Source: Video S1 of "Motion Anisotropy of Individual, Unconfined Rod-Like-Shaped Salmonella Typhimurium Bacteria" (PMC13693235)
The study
The authors use fluorescence microscopy and single-particle tracking to follow individual Salmonella Typhimurium in liquid, away from surfaces. They relate each cell's frame-to-frame displacement to the orientation of its long axis, and compare wild type with flagellin mutants.

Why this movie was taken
It is a representative example of the motion of an individual bacterium. The cells are rod-shaped (about 3 by 0.8 µm when immobilised), express GFP constitutively (bright signal on a grey background) and were grown to mid-exponential phase; flagella are not labelled. The strain is probably wild type, but this is not stated for this file. Cells are suspended in a PBS-based solution at room temperature, imaged about 30 µm above the dish bottom by widefield microscopy (63x oil objective) with a fixed focal plane, so the image is a 2D projection of 3D motion. Single panel, acquired at 43 frames per second; no clock is printed and the playback speed is not stated. Scale bar 4 µm.

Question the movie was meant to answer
How does an individual unconfined bacterium move, and how is its long axis oriented relative to its path over time?

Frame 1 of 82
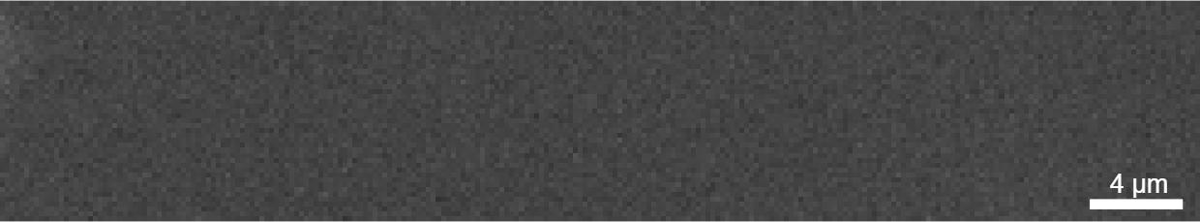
Salmonella Typhimurium is a rod-shaped swimmer, here about 3 by 0.8 µm, which in wild-type form carries several flagella spread over its body. From other work on Salmonella and E. coli, each helical filament is built of flagellin and turned by a proton-driven motor in the envelope. When the motors turn counterclockwise, the filaments bundle behind the cell and push it forward in a run. When one or more turn clockwise, the bundle loosens and the cell reorients in a tumble. Viscosity dominates at this scale, so a cell stops almost at once without thrust, and Brownian motion constantly jostles and rotates it. A rod also meets less drag along its length than across it, so even passive diffusion is somewhat direction-dependent. The experiment asks how closely a free cell's path follows its long axis, far from surfaces that would bend its course.

No cell body is resolved yet. The liquid in the focal plane holds only background, apart from a faint, diffuse glow at one edge of the field. This is probably GFP from a bacterium outside the focal plane or just entering the view. Its orientation, motility and flagellar state cannot be judged, and the filaments would be invisible anyway because only the cytoplasm is labelled.

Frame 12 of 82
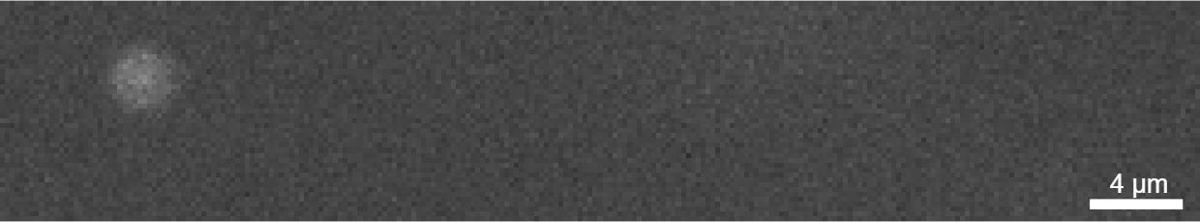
A single bacterium has entered and is travelling steadily across the field, so the glow at the edge was this cell arriving. Once fully in view it covers about 5 µm in seven frames, mostly in one direction. If each movie frame is one acquired frame, that is roughly 30 µm/s, within the range known for swimming *Salmonella*. Brownian motion would move a cell this size only a few tenths of a micrometre in that time, so this is probably a flagella-driven run, although without a reference particle, flow cannot be excluded.

The path bends slightly sideways at the end, with no stop or sharp turn that would suggest a tumble. The GFP spot spreads and dims, tightens, spreads again and tightens, so the cell's depth or tilt probably varies, perhaps as the body wobbles against its rotating bundle. The cell remains a defocused, nearly round spot, so its long axis cannot yet be compared with its path.

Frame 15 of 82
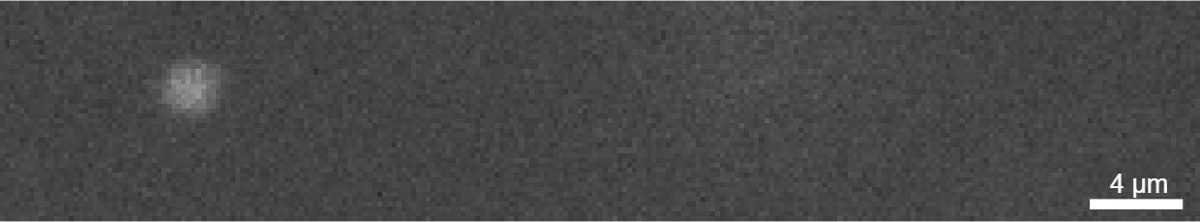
The bacterium keeps swimming along nearly the same heading, covering about 2 µm in three frames. At one acquired frame per movie frame, that is again close to 30 µm/s. With viscosity stopping an unpowered cell almost at once, this sustained progress fits continuous thrust from an intact flagellar bundle, and there is no pause or sharp turn to suggest a tumble. The sideways bend noted earlier continues only as a shallow slant. The individual steps are uneven, which may reflect body wobble or simply the uncertain centre of a blurred spot.

The GFP spot becomes more compact and brighter, so the cell is probably nearing the focal plane, and its true 3D speed may slightly exceed the projected one. A change in tilt could contribute. It is still almost round, so its long axis cannot be read: this could be a defocused rod or one tilted steeply toward the viewer.

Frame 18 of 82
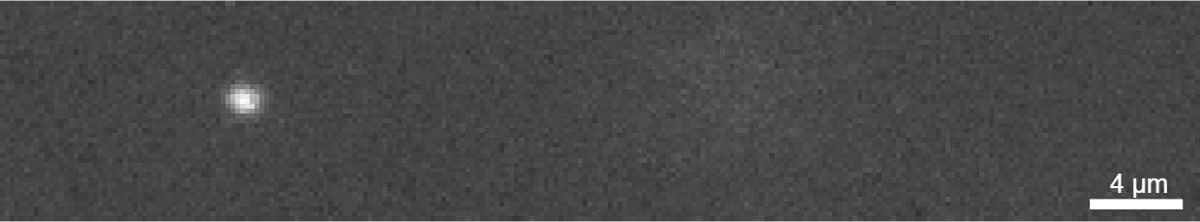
The bacterium is still travelling fast, and its body is probably either tilted steeply toward the viewer or unusually short, so its long axis and path cannot be assumed to align. Its GFP image has shrunk to a bright, nearly round spot little more than 1 µm across. Simple defocus would enlarge and dim a flat 3 µm rod, so it cannot be a flat rod of that length that was merely out of focus.

The cell covers about 2.4 µm in three frames, roughly 34 µm/s at one acquired frame per movie frame, so flagellar thrust probably continues. A faint broad haze ahead, probably a second bacterium far out of focus, meanwhile shifts about 1.8 µm crosswise to this path, so one uniform flow carrying both is a poor explanation. If the first cell were moving straight along a steep axis, its 3D speed would be well above what is usual for *Salmonella*. A short body, or one held at a large angle to its bundle, is therefore more plausible. The spot tightens, broadens slightly and tightens again, which fits wobble or depth change without proving either. The heading barely shifts, with no sign of a tumble.

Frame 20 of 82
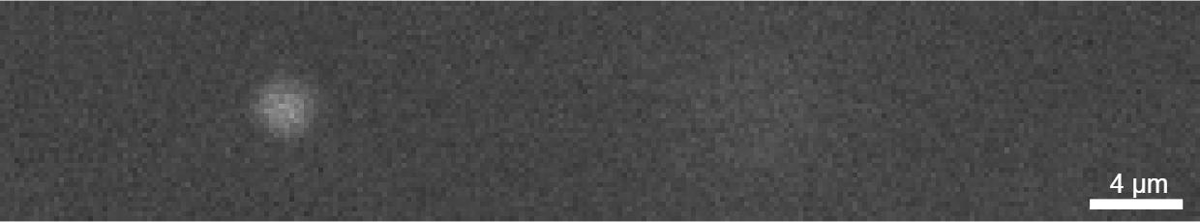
The bacterium keeps swimming at an undiminished pace while its body moves out of focus, probably through a change in depth, perhaps combined with tilt. It advances about 1.8 µm in two frames, in nearly equal steps (roughly 38 µm/s at one acquired frame per movie frame), with only a slight sideways drift. This fits continued bundle thrust and gives no sign of a tumble.

The GFP spot stays compact for one frame, then abruptly dims and spreads to nearly twice its width. Its total light hardly changes, so the cell has not bleached; most of the cytoplasm has probably left the focal plane. A depth shift of about a micrometre would suffice. Wobble may contribute: in *E. coli* the body counter-rotates at about 23 ± 8 Hz (PMC12173490), about half the frame rate, so it would be sampled too sparsely to follow. The image stays round, leaving the long axis unreadable.

The faint haze ahead, probably another cell far out of focus, slides on across the first cell's path by nearly 1 µm. Two bodies moving almost at right angles are hard to explain by one flow, although they lie at different depths.

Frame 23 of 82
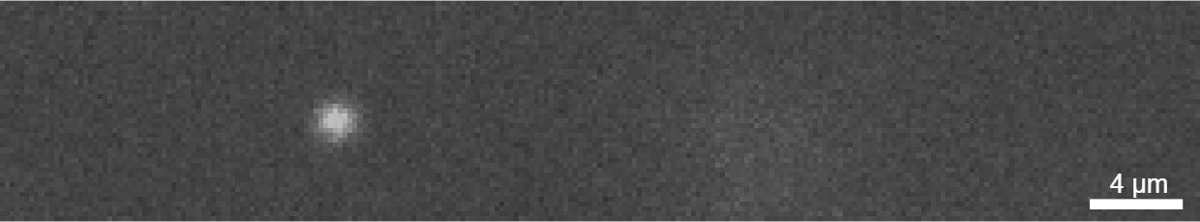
The bacterium is probably wobbling or following a tight helix as it swims, because its GFP spot now alternates from one frame to the next: broad and dim, compact and bright, broad and dim, compact again. This weakens my earlier suggestion that it was simply moving out of focus. A depth change of about a micrometre that reversed every frame is hard to explain by swimming up and down, but easier if an off-axis body counter-rotates against its bundle and swings its cytoplasm through the focal plane. At 43 frames per second the alternation would appear as about 21 Hz, a plausible body-rotation rate, but this is the sampling limit and a faster rhythm could look the same. Focus vibration is not excluded.

The cell advances about 2.3 µm, roughly 33 µm/s, with slightly shorter later steps and a steady slant. It shows no pause or turn that would suggest a tumble. Its image stays nearly round, so the long axis remains unreadable.

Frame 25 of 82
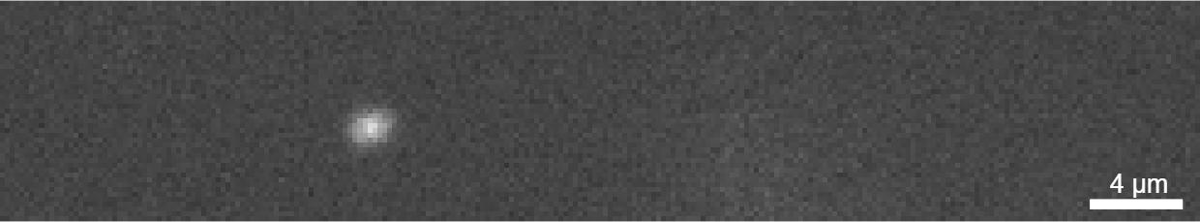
The bacterium is swimming on with its long axis probably angled to its path, the first hint of the relationship the movie was made to show. Its GFP image, nearly round until now, becomes slightly elongated, about 1.4 by 1.1 µm at half brightness. It leans to one side of the travel direction while the cell drifts to the other. Blur from forward motion would stretch the image along the path, so it cannot alone explain this slant. The image is still much shorter than a 3 µm rod, so the body is either tilted out of the plane or unusually short. Off-axis wobble fits, but one weakly elongated image could also reflect uneven defocus.

The cell covers about 1.5 µm, roughly 33 µm/s, consistent with continued thrust and no tumble. It stays compact and bright in both new frames, so my 21 Hz alternation does not persist; any wobble is less regular or poorly sampled.

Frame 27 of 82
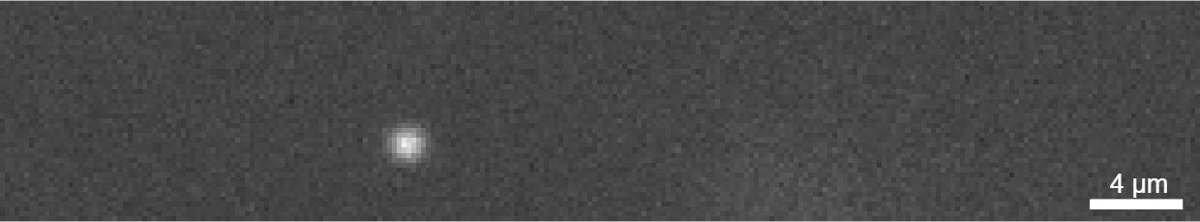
The bacterium keeps swimming at full pace while its body either tips toward the viewing direction or changes depth slightly. It advances about 1.7 µm in two similar steps, roughly 36 µm/s at one acquired frame per movie frame. Its course still slants to the same side, so thrust probably continues and nothing suggests a tumble.

The slanted elongation does not last: the GFP image is already rounder after one frame, then becomes a nearly round spot about 1.2 µm across, staying bright. For a 3 µm rod already steeply tilted, a change of only about 10° would do this, and off-axis wobble could supply it within two frames. A short body would need only a small turn or focus shift, because defocus still rounds its image. The earlier angle to the path was therefore at most momentary, and the long axis is again unreadable.

The faint haze, probably a second cell far out of focus, moves another micrometre crosswise toward the edge of the view, with much less forward motion than this cell, so a single flow carrying both remains unlikely.

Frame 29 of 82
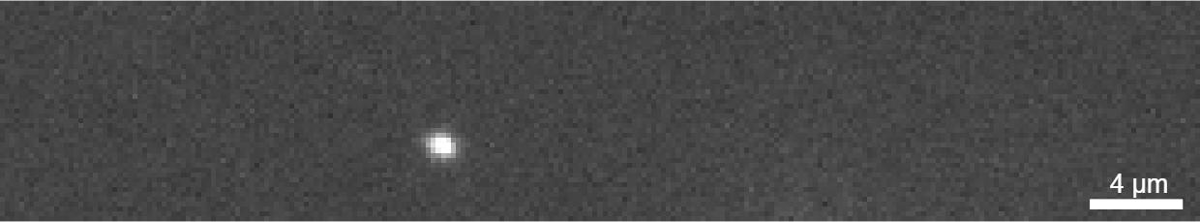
The bacterium keeps swimming forward while its body probably wobbles about its path. It gains about 1.5 µm in two frames (roughly 32 µm/s at one acquired frame per movie frame), but unevenly: about 0.5 µm, then 0.9 µm. A tumble could slow it briefly, yet the heading holds and the sideways slant nearly levels out, so none is evident. A body swinging through focus would also shift the brightest part of its image by a few tenths of a micrometre, making steady thrust look uneven.

The GFP image first broadens, dims and becomes lopsided, then contracts to its brightest, tightest spot yet, about 1 µm across. A flat 3 µm rod would look longer. Cytoplasm stacked along the viewing direction would give this image, but so would a short body reaching best focus. The broadening and reversal fit irregular or undersampled wobble better than one steady change of tilt or depth. The spot is slightly longer close to the path, but display saturation and motion blur make that unreliable as the long axis.

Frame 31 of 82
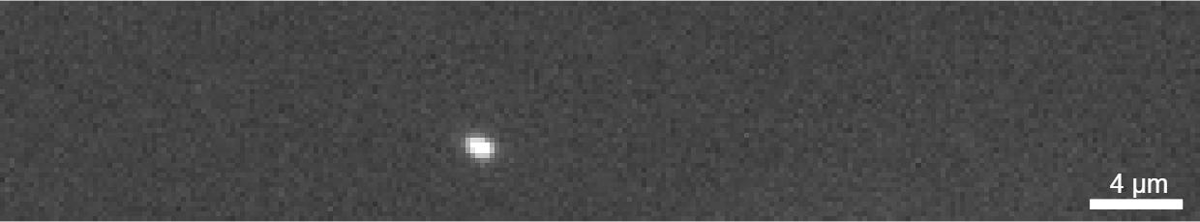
The bacterium keeps swimming at a steady pace while the projected tilt of its long axis changes from frame to frame. It advances about 1.6 µm in steps of about 0.7 and 0.9 µm (roughly 35 µm/s at one acquired frame per movie frame), so the short step noted earlier was not the start of a slowdown. Its heading holds, with only a slight sideways drift, and nothing suggests a tumble.

The GFP image stays compact. It first lies almost along the path, then becomes a small oval of about 1.2 by 0.9 µm that leans toward the drift, perhaps 15–20° from the direction of travel, whereas the earlier slanted image leaned away from it. A body precessing about its bundle axis would produce such opposite leans. However, the oval spans only a few camera pixels and its core is saturated, so the angle is tentative. It remains far shorter than a 3 µm rod, so the body is either still steeply tilted out of the plane or unusually short.

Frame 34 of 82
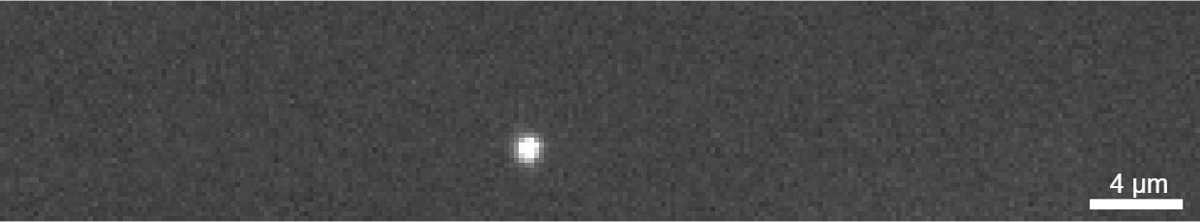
The bacterium is probably swimming along a tight helix, or swinging its body about its mean path, because for the first time it visibly zigzags. It shifts roughly 0.4 µm to one side, 0.5 µm back and 0.2 µm out again, while advancing about 2.1 µm overall (roughly 30 µm/s at one acquired frame per movie frame). Brownian motion would typically move a cell this size sideways by only about 0.1 µm per frame. The mean heading returns at once, so this looks more like wobble than a tumble.

The GFP spot dims and broadens just as the cell swings back, then tightens again. Coupled sideways and depth changes are what an off-axis body turning against its bundle would produce, and they make focus vibration alone less likely. The earlier oval is lost after one frame, replaced by a slight elongation across the path, which forward blur cannot explain. The long axis thus probably reorients faster than the course, but it remains too foreshortened to measure.

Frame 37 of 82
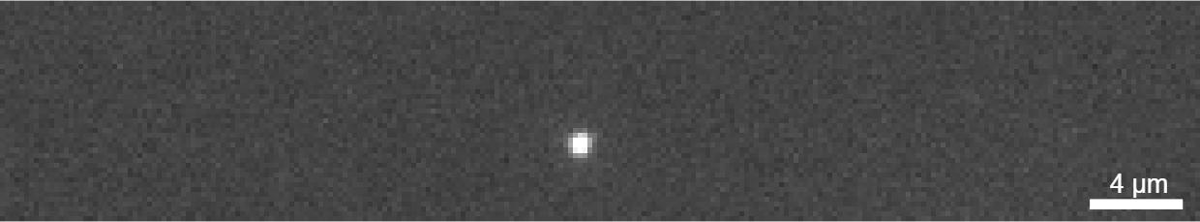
The bacterium keeps swimming, still swaying from side to side, but with shorter strides as the interval goes on. It gains about 2.2 µm overall (roughly 32 µm/s at one acquired frame per movie frame), in steps of about 1.0, 0.7 and 0.55 µm. A weakening or loosening bundle could slow it, but so could a body swing that shifts the visible centre forward and then back, or a change in its course toward or away from the viewer. Three steps cannot separate these; the mean heading holds, so no tumble is evident.

The sideways steps alternate by only about 0.2 µm, roughly half the earlier zigzag and not far above Brownian jitter and centring error, so they support wobble only weakly. The GFP spot stays bright and tightens to about 1 µm, without the dimming that accompanied the larger swing. Its cytoplasm therefore probably stays near focus. A 3 µm rod would have to stay steeply tilted to look so short; an unusually short body would explain it without that. The faint stretch across the path is too small to define its long axis.

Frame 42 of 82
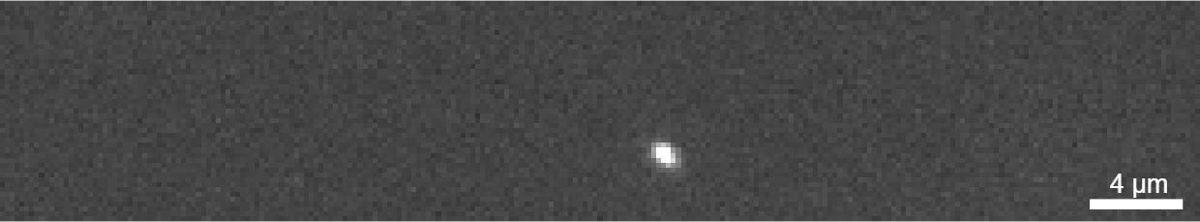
The bacterium keeps swimming while its body probably precesses around its mean course, with its long axis at times strongly oblique to the path. It gains about 3.6 µm in five frames (roughly 31 µm/s at one acquired frame per movie frame). Its forward strides hold near 0.7 µm after a slightly longer first one, so the earlier shortening was not the start of a stop.

The sideways zigzag returns, growing to about 0.3, 0.35 and 0.55 µm in alternating directions, and the cell ends about 0.5 µm to one side. The swings exceed expected Brownian jitter, which supports wobble or a tight helical path more than a tumble.

The GFP image first lengthens nearly across the path, then leans obliquely, rounds up, and finally becomes an oval of about 1.1 by 0.8 µm, perhaps 40° off the course. Forward blur cannot produce these slants, but their few camera pixels leave the angles approximate. Even the longest image is well under half a 3 µm rod. A body swinging around an in-plane course should sometimes lie flat and show its length, so an unusually short cell now seems at least as likely as steep tilt.

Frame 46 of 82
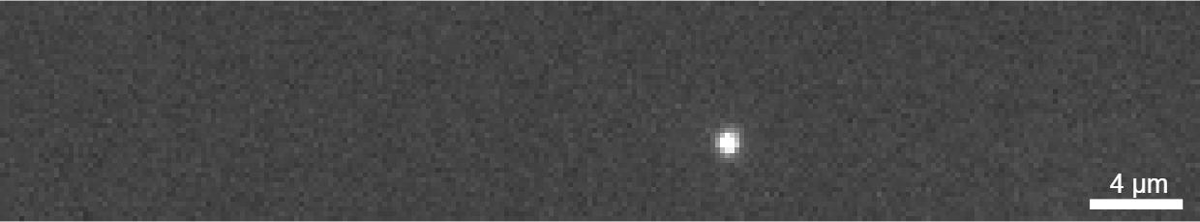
The bacterium probably keeps precessing as it swims, its body swinging from oblique to nearly in line with the path and then closer to end-on. Its slanted GFP oval aligns with the course for two frames, about 1.3 by 0.9 µm, before rounding to about 1 µm while staying bright. Motion blur could contribute to the aligned shape, because the forward strides are also longest then, but not to the earlier slant.

The cell gains about 2.6 µm in four frames, in forward steps of about 0.8, 1.0, 0.5 and 0.35 µm, an average of roughly 28 µm/s at one acquired frame per movie frame. The last step also carries it about 0.5 µm sideways, so its momentary path is more than 50° off its mean course. A swinging body, a course tipping toward the viewer, or a loosening bundle starting a reorientation could each explain this. The earlier zigzags reversed from such swings, so whether the heading returns will help separate wobble from a tumble.

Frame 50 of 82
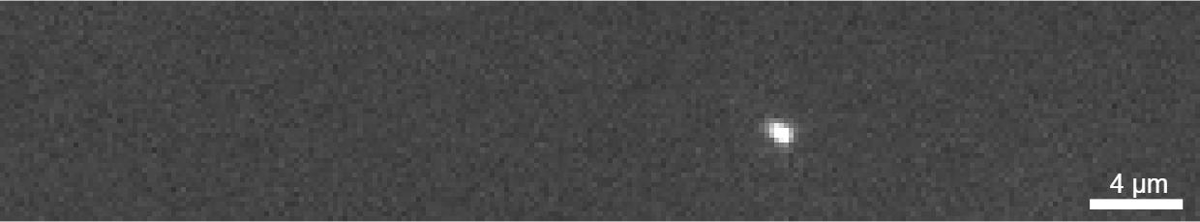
The bacterium probably continues its run with a wobbling body, because its heading returns to the mean course in the very next frame after the large sideways step noted last time. A completed tumble would usually leave the cell on a new heading. Another sideways step of about 0.4 µm follows, again giving way to nearly straight travel. This second step is not reversed, so the course may be bending slightly.

The cell gains about 2.3 µm in four frames, in alternating strides of roughly 0.7, 0.45, 0.8 and 0.4 µm. That averages about 24 µm/s at one acquired frame per movie frame, continuing a decline from 31 and 28. A course tipping toward or away from the viewer could explain this, as could weaker thrust.

The GFP spot dims and narrows during the sideways step, so the cytoplasm probably swings in depth too. The spot then brightens and becomes an oval of about 1.2 by 0.8 µm, roughly 35–40° off course and leaning opposite to the drift. The foreshortened body is thus again oblique to its path.

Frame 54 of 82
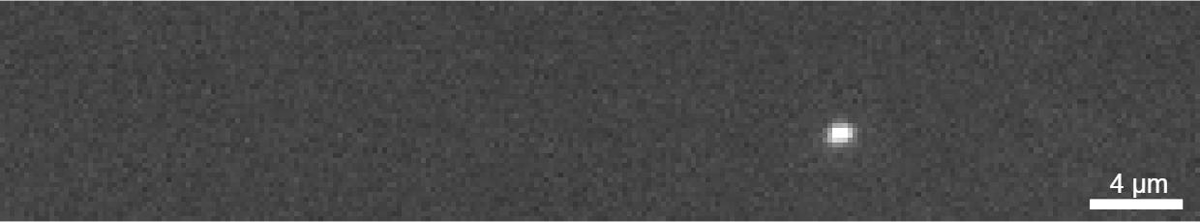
The bacterium probably keeps swimming with its body rotating around the mean course, because its projected long axis turns while the path barely does. After leaning one way, the GFP image leans steeply the other way. It then stands nearly across the path, leans obliquely and ends as an oval of about 1.1 by 0.8 µm nearly in line with travel. From the second image on, this would fit a sweep in one sense, but in uneven jumps of roughly 15, 65 and 55°, and sampling is too sparse to exclude irregular flips.

The cell first advances only 0.3 µm while shifting 0.2 µm sideways, then resumes strides of 0.7–0.8 µm and reverses most of the shift. The average recovers to about 27 µm/s at one acquired frame per movie frame, which argues against steadily weakening thrust or a completed tumble.

Having stayed compact for about 17 µm, the cell is probably travelling close to the focal plane, at most on a shallow slope, making my suggestion of a tipping course less likely. Wobble alone cannot keep its image so short, since an in-plane swing would reveal a 3 µm rod. An unusually short body is the simpler explanation.

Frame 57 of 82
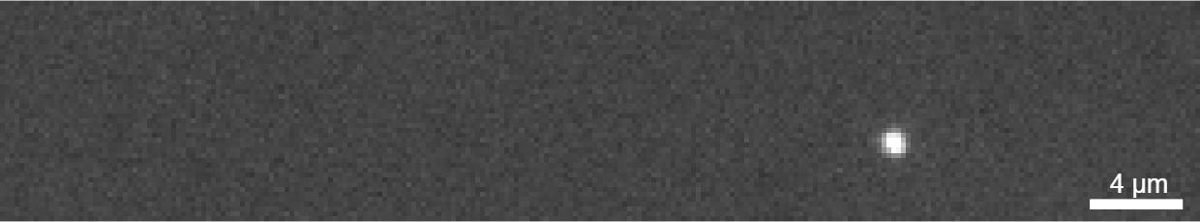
The bacterium probably keeps running with a strongly wobbling body, since its projected long axis crosses from one side of the path to the other while its course bends only slightly. Its GFP image starts nearly in line with travel, then leans roughly 30–40° to one side, opposite to the drift. One frame later it leans about 50° to the other side, slightly dimmer and narrower (about 1.2 by 0.8 µm), before becoming brighter and rounder, still slightly longer obliquely to the path. Forward blur cannot explain these opposite slants.

These uneven jumps do not settle into a steady sweep. A swing to either side fits better with a body precessing on a wide cone, sampled too sparsely to follow, though irregular tilting remains possible.

The cell gains about 2.3 µm (roughly 33 µm/s at one acquired frame per movie frame) in strides of about 0.95, 0.65 and 0.7 µm. It drifts 0.35–0.4 µm sideways over the first two, then travels straight. This recovered speed supports sustained thrust without a tumble.

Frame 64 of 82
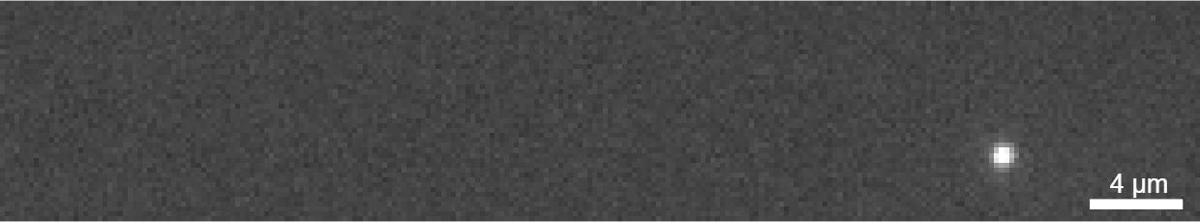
The bacterium probably continues its run with a precessing body, since its projected long axis goes from in line with the path to nearly across it while the mean course stays almost straight. The GFP image first becomes a dimmer oval of about 1.0 by 0.8 µm along the path, then rounds up, stands nearly across it for about three frames (about 1.0 by 0.8 µm) and rounds again. The aligned oval appears after the shortest stride, about 0.45 µm, so forward blur is an unlikely cause.

The cell gains about 4.7 µm in seven frames, roughly 29 µm/s at one acquired frame per movie frame. A sideways step of about 0.5 µm follows the aligned image, but nearly straight travel resumes, and a later 0.3 µm swing mostly reverses, favouring wobble over a tumble. Progress with the projected body across the course fits bundle thrust acting at an angle to the body better than diffusion. A faint halo now surrounds the cell on all sides and is stronger than it was about 15–20 frames ago. The whole cell is therefore probably sliding slowly away from best focus, rather than showing one tilted end.

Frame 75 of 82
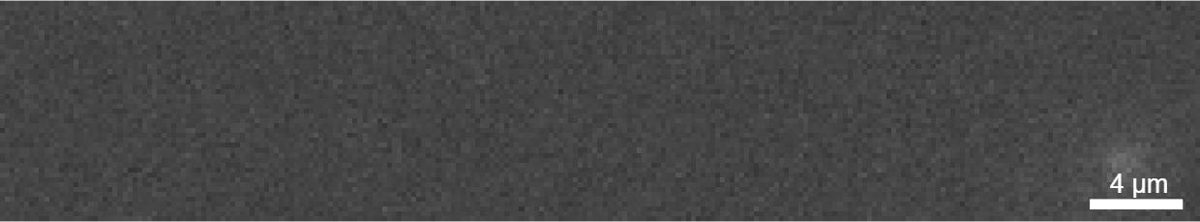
The bacterium probably drifts out of the focal plane and loses projected speed as it does, the first clear break in its run. Until then it gains about 2.9 µm in four frames (roughly 31 µm/s at one acquired frame per movie frame). Its bright GFP oval leans about 30° to one side of the course, flips to about 35° on the other, then stands nearly across it, extending the swings of its axis.

Within one frame the image dims and broadens, although the cell still steps about 0.6 µm forward and 0.2 µm sideways. Over the next two frames it makes almost no projected progress. Its core tightens once more into an oval, then it continues at about half speed near its old heading while fading to haze. This haze is a small core with a broad skirt, unlike the even, sharp-edged disc seen when the cell arrived. The cell has therefore probably crossed the focal plane and is leaving on its other side, along a slope already hinted at by its growing halo. The spreading argues against bleaching.

A brief tumble or partial bundle loosening could cause the slowdown; a large body swing or a steeper stretch of path could also hide motion in depth. The centre of a blurred image is also uncertain.

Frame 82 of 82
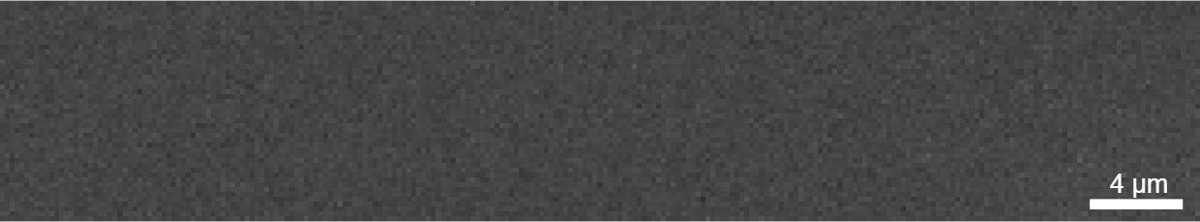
The bacterium probably resumes near-full-speed swimming after its brief slowdown and leaves the view, still out of focus. Its faint GFP haze advances about 2.6 µm over four frames, roughly 28 µm/s at one acquired frame per movie frame, with a slight sideways drift. It reaches the edge of the view and is gone by the end, so its disappearance reflects exit as well as defocus and says nothing about loss of motility.

This recovery near the old heading is unlike a completed tumble and unlike a lasting steep turn in depth, which should have kept projected speed low. A path sloping gently through the focal plane, perhaps with a brief loosening of the bundle, fits better. The haze is too dim to separate these or show the long axis.

Overall, this cell holds a nearly straight mean course while its projected axis swings from aligned to almost crosswise. Precession of the body against the flagellar bundle remains the likeliest cause, acting on what looks like an unusually short body, but the 2D image cannot give its true 3D angle, and the bundle was never visible.

